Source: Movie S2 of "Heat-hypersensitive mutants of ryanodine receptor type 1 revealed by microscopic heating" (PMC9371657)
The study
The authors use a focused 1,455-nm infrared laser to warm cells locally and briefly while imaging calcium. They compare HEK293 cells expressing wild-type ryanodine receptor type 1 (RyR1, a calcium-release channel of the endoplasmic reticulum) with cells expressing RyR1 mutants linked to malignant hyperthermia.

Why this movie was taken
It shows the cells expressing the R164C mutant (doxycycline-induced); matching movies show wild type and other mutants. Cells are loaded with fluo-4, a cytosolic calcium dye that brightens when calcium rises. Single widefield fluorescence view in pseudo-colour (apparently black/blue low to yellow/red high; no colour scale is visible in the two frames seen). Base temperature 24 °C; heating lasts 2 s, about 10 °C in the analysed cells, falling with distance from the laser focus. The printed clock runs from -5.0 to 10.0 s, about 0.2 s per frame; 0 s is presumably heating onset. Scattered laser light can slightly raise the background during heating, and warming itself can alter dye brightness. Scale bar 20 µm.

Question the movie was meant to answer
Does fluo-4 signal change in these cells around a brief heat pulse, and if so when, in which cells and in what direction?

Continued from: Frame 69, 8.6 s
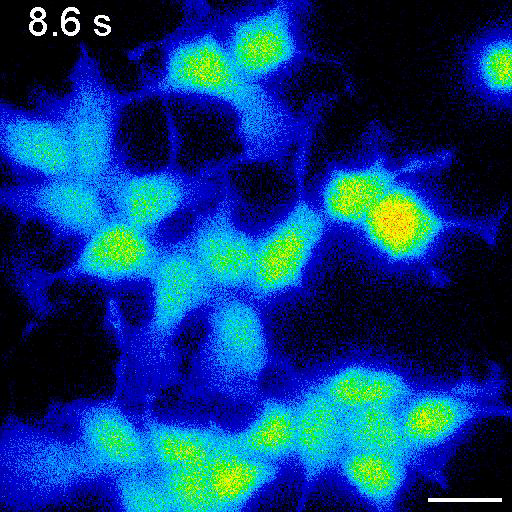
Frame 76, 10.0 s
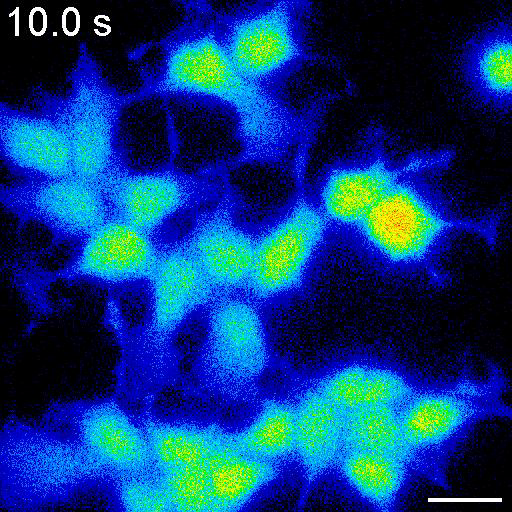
The cells have essentially reached a steady calcium balance by 10.0 s, eight seconds after heating ended, and most hold it about 5 to 25% below their resting fluo-4 signal. Over these 1.4 s nearly all cells vary no more than frame-to-frame flicker. The late-responding cell at the upper-right edge settles at its resting level. The dip tends to be deeper nearer the bright point, where heating was probably stronger. Bleaching explains it poorly: the baseline was flat, and cells in the matching wild-type movie, imaged for as many frames, mostly end near or slightly above where they began. Release and leak now match SERCA uptake and export at a lower cytosolic calcium, probably because stores have not fully refilled.

No cell has fired again, so the heat pulse produced one calcium rise in these R164C cells: it began within about 0.4 s of heating in most cells, appeared without a wave between cells, and was cleared over several seconds. Heat-opened RyR1 reinforced by released calcium remains the likeliest source. In the wild-type movie no cell rises comparably, which supports a role for the mutation, though one field of each cannot prove it, and cells lacking RyR1 would be needed to exclude other leaks or entry.

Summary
Resting cells keep cytosolic calcium low by balancing release and leak against SERCA uptake and plasma-membrane export. This balance held from -5.0 to 0 s, so R164C RyR1 was not triggering visible calcium bursts at 24 °C. Slight dimming near the laser focus at 0.2 s probably came from dye warming. By 0.4 s calcium was rising in most cells, and by 0.6 s in the far-left ones too; cells farther from the focus rose and peaked later, not always less. Heat-opened RyR1 reinforced by released calcium is the likely source, though other leaks or entry remain possible. Many early responders were declining by 2.0 s, while others stayed high. A jump at 2.2 s, as heating ended, fits dye recovering its brightness on cooling. Calcium then fell with no renewed release, passed its resting level at about 4 to 5.5 s in most cells, and levelled off below it by 8.6–10.0 s.

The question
Yes: fluo-4 signal rises in every cell measured during heating and falls afterwards. Frames from -5.0 to 0 s show a flat baseline; 0.4 s shows the rise beginning in most cells, including two more than 70 µm from the focus; 0.6–2.0 s show it in all cell bodies. Half the rise is reached at about 0.65 s within 45 µm of the focus and 0.9 s beyond 70 µm. Frames from 2.8 to 10.0 s show decline, ending below baseline in most cells. Peak size is uncertain because the display saturates and warm dye is dimmer. In the matching wild-type movie no cell rises comparably, and one bright cell falls. This supports a mutant effect from one field of each; cells lacking RyR1 are needed to identify the source.

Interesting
1. Most cells finish 5 to 25% below baseline, more so nearer the focus. Partly emptied stores may leak less and take up more; in other work R164C already drains the store and raises resting calcium in HEK293 cells (PMC4482644), leaving room to fall. Bleaching and focus drift are unlikely, since wild-type cells mostly end near baseline and cell positions and outlines stay steady. I am confident of the dimming, fairly confident of a calcium fall. A ratiometric dye with an endoplasmic reticulum calcium sensor would test this.

2. The upper-right and leftmost lower-cluster cells, both over 70 µm from the focus, more than double their signal and recover last, both still at least half above baseline at 4.2 s. RyR1 amount or store filling may outweigh temperature. The pattern is certain, the cause unknown; mapping temperature and tagging RyR1 in each cell would help.

3. Many early responders decline before heating ends, and peaks come later with distance from the focus. Store depletion, RyR1 closing or faster SERCA in hotter cells could explain this; I am moderately sure it is a real calcium fall. Longer pulses with store imaging, and SERCA inhibition just before heating, could separate them.

